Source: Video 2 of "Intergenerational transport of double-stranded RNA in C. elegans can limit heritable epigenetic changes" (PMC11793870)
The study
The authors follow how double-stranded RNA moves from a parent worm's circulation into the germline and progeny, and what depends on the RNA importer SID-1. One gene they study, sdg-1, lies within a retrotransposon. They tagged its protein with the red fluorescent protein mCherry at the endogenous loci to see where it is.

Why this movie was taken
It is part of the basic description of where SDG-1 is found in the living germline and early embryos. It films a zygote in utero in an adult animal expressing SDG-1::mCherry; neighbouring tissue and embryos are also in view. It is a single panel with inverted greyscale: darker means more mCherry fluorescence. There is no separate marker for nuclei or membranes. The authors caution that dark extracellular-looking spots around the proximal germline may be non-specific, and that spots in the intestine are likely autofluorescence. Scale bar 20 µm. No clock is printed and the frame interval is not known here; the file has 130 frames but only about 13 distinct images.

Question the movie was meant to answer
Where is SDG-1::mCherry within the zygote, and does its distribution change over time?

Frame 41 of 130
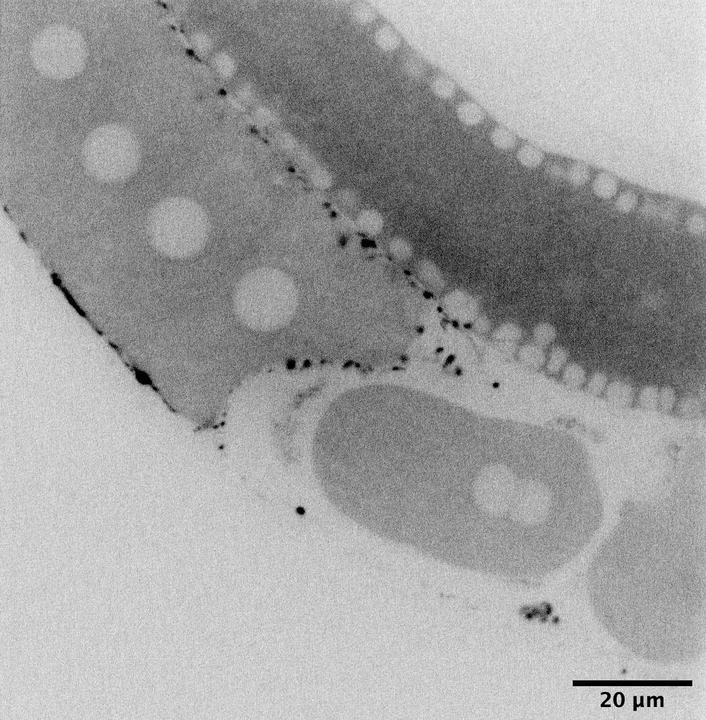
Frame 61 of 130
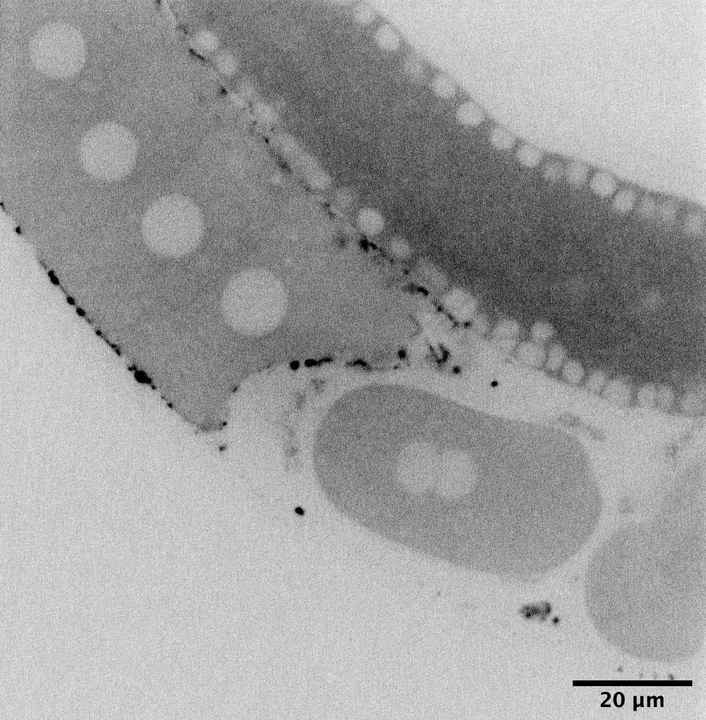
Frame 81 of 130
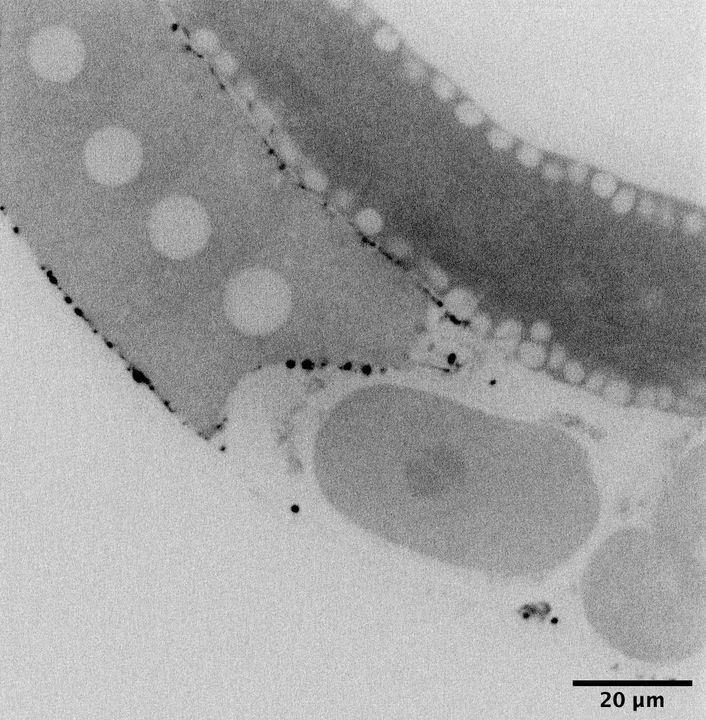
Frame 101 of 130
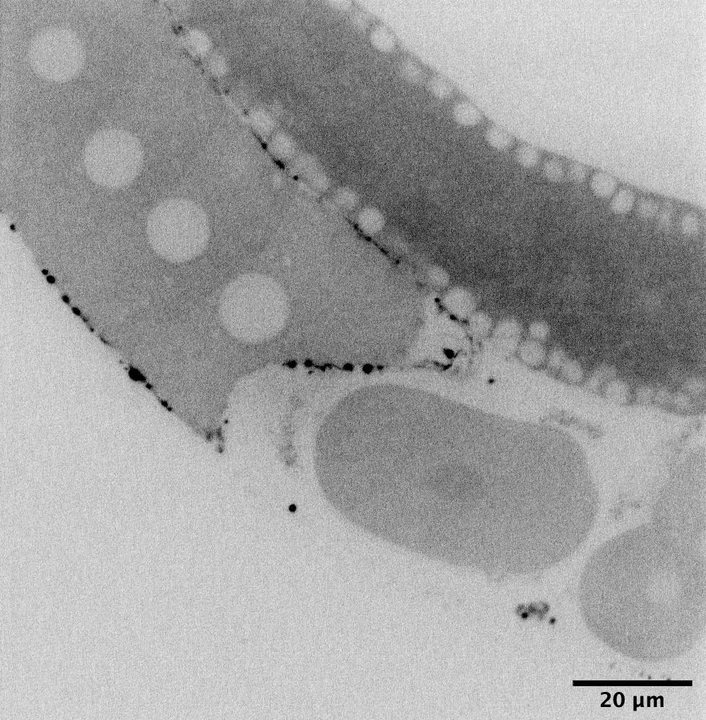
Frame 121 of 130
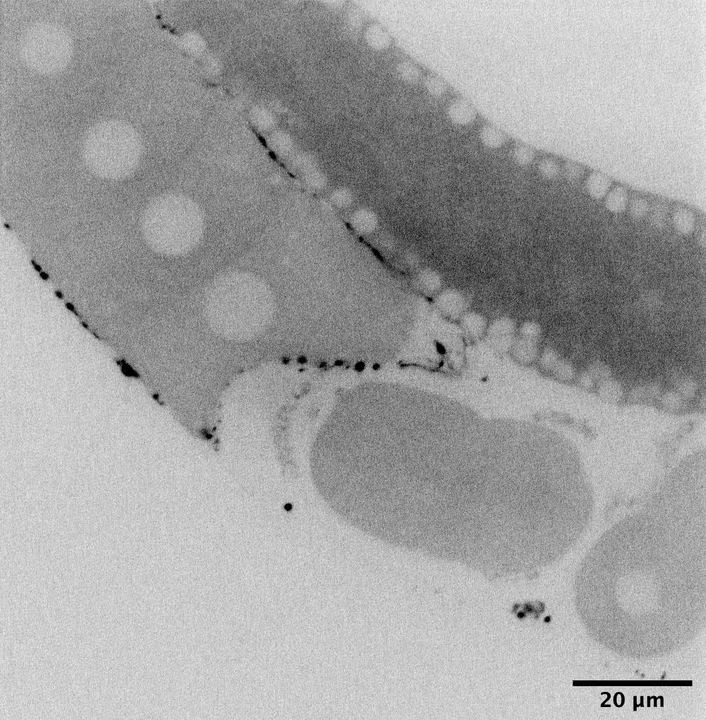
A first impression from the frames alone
SDG-1 enters the mitotic region in two steps, first equalizing and then exceeding the cytoplasm. Seen: both pronuclei are clear pale discs at frame 61. Both have lost contrast at frame 73, and a patch richer than the cytoplasm occupies the same place at frame 81. No image shows one pronucleus filled while the other stays pale. Known: a permeabilized envelope lets proteins mix, but mixing alone cannot raise a protein above the cytoplasmic level. Inference: barrier loss comes first and retention or preferential partitioning follows. The delay suggests that the binding site or organelle-free space forms only after the barrier opens. For a retrotransposon-embedded gene involved in heritable RNA silencing, a timed window of access to the chromatin region could matter functionally.

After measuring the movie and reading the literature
SDG-1 fills the dividing nucleus, then concentrates there
In all 4 nuclear entries seen in three movies, the protein SDG-1 goes from being kept out of the worm embryo's nucleus to being richer there than in the cytoplasm; only 1 of the 4 was caught with the two levels nearly equal, so separate steps are not shown.

What cannot be tested comes first. No envelope, ER or inert-protein marker is present, and entry is seen in only one or two images per event, so neither a delay nor its cause can be shown here.

SDG-1::mCherry is kept out of the zygote's two pronuclei. The first reader saw the pale discs vanish in one image and a darker patch replace them in the next, and inferred two steps. The sequence is real. After removing the cytoplasmic gradient, the nucleus/cytoplasm ratio is about 0.55, 1.06 and 1.23 in successive images, against matched sites that vary by 1.3 grey levels.

Exclusion followed by enrichment is seen in 4 of 4 entries: the zygote, its neighbour, an embryo in Video 3 and a cell in Video 4. They may come from one animal. A near-equal image is seen in 1 of 4. In the other three the nucleus is caught partly filled, below the cytoplasm, and is enriched one image later. As a fraction of the whole rise, the intermediates lie at 0.10 to 0.42, and the zygote's at 0.74, with parity at 0.51 to 0.66. A continuous rise sampled at chance times explains this spread, and the zygote's image already has an enriched core. A protein going from exclusion to excess must pass parity, so one such image is not a step. A short pause is not excluded.

One measurement went against me. In Video 3 another pair of nuclei fades while the oocyte references stay steady, so steady references alone do not rule out loss of plane. Those nuclei shrink as they fade, whereas the filling ones keep their width; in the zygote the patch returns at the pronuclear site and size. Loss of plane is therefore unlikely, not impossible.

The overshoot does not need a binding site. In oocytes, inert tetrameric GFP also concentrates when the envelope opens, because ER keeps organelles out; 1.3-1.4-fold is predicted and 1.2-fold measured for tubulin. In the zygote, however, MEX-5 enters without accumulating while dynein regulators do accumulate. This movie cannot decide. A tag effect is unlikely: mCherry lacking SDG-1 is enriched in pronuclei.

The paper's Figure 7D already shows the blank image at 2 min and the dark patch at 3 min, and the text reports enrichment upon envelope breakdown. The nearest other paper measures such entry times for other proteins in the same cell. What remains is a rough ratio and the levels of a few intermediates. Seconds-scale volumes of SDG-1 beside an inert fusion and an ER marker would decide.

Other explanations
1. Two true steps, with binding or compartment formed after the barrier opens (about 20%). For: 1 of 4 events has a near-parity image. Against: 0 of 3 other events show one; core already enriched. Needs seconds-scale volumes with ER and envelope markers: cannot be run.
2. Selective retention rather than space exclusion (about 45% as cause of overshoot; not exclusive of 1). For: dynein regulators exceed MEX-5 and GFP in the zygote; SDG-1 on apparent microtubules in 16 of 86 cases, possibly imaging stress. Against: fill matches the pronuclear outline with a pale seam, not fibres; inert tetrameric GFP concentrates too, in meiosis. Needs an inert size-matched fusion and FRAP: cannot be run.
3. Loss of plane at 71-80 (about 10%). For: Video 3 left pair fades with steady references. Against: both pronuclei (roughly 50 px each) would have to leave and a filled pair of the same size reappear at the same site; core is dark, not faint pale; oocyte references steady.
4. Duplicate-frame or display artefact (under 3%): holds are understood, references steady.
5. Tag alone (under 3%): mCherry without SDG-1 is enriched in pronuclei rather than excluded.

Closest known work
Nearest: PMC9273622 (opened), C. elegans first mitosis: cytoplasmic proteins enter at envelope breakdown and exceed cytoplasm, with times of crossing a normalized level of 1 measured; dextran also accumulates, PEG, MEX-5 and GFP do not. Same cell, region and sequence; differs in protein and time resolution.
PMC11222656 (opened): tubulin (1.2-fold) and inert tetrameric GFP concentrate in the nuclear volume at germinal vesicle breakdown; organelle exclusion predicts 1.3-1.4-fold. Mainly oocytes.
PMC13277809 (opened): later SDG-1 preprint; enriched in dividing nuclei, excluded otherwise; mCherry-only enriched in pronuclei. No entry kinetics in passages read.
PMC10355831 (opened): stepwise pore disassembly and permeabilization in this zygote; no SDG-1.
Hayashi 2012: only as cited in these papers.
Left as new: an approximate ratio and intermediate levels for SDG-1 in 4 events.

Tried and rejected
Repeated or spliced frames: 10-frame holds only. Cytoplasmic gradient as a false patch: removed with a quadratic fit and shifted footprints. Focus: rejected for the zygote only as less likely, after a check showed a nucleus pair fading with steady references. Ring-based core-minus-surround at main 66: unreliable for abutting pronuclei, replaced by the footprint measure. Searched-disc measure in Video 3's last left image gave -7.2 and -6.0, but null discs gave up to -16.4 and the picture still shows faint pale spots, so its apparent parity is noise-limited and not counted. A general parity plateau: 0 of 3 other events. Correction to my first draft: 'none rests at parity' and 'focus loss under 5%' were too strong.

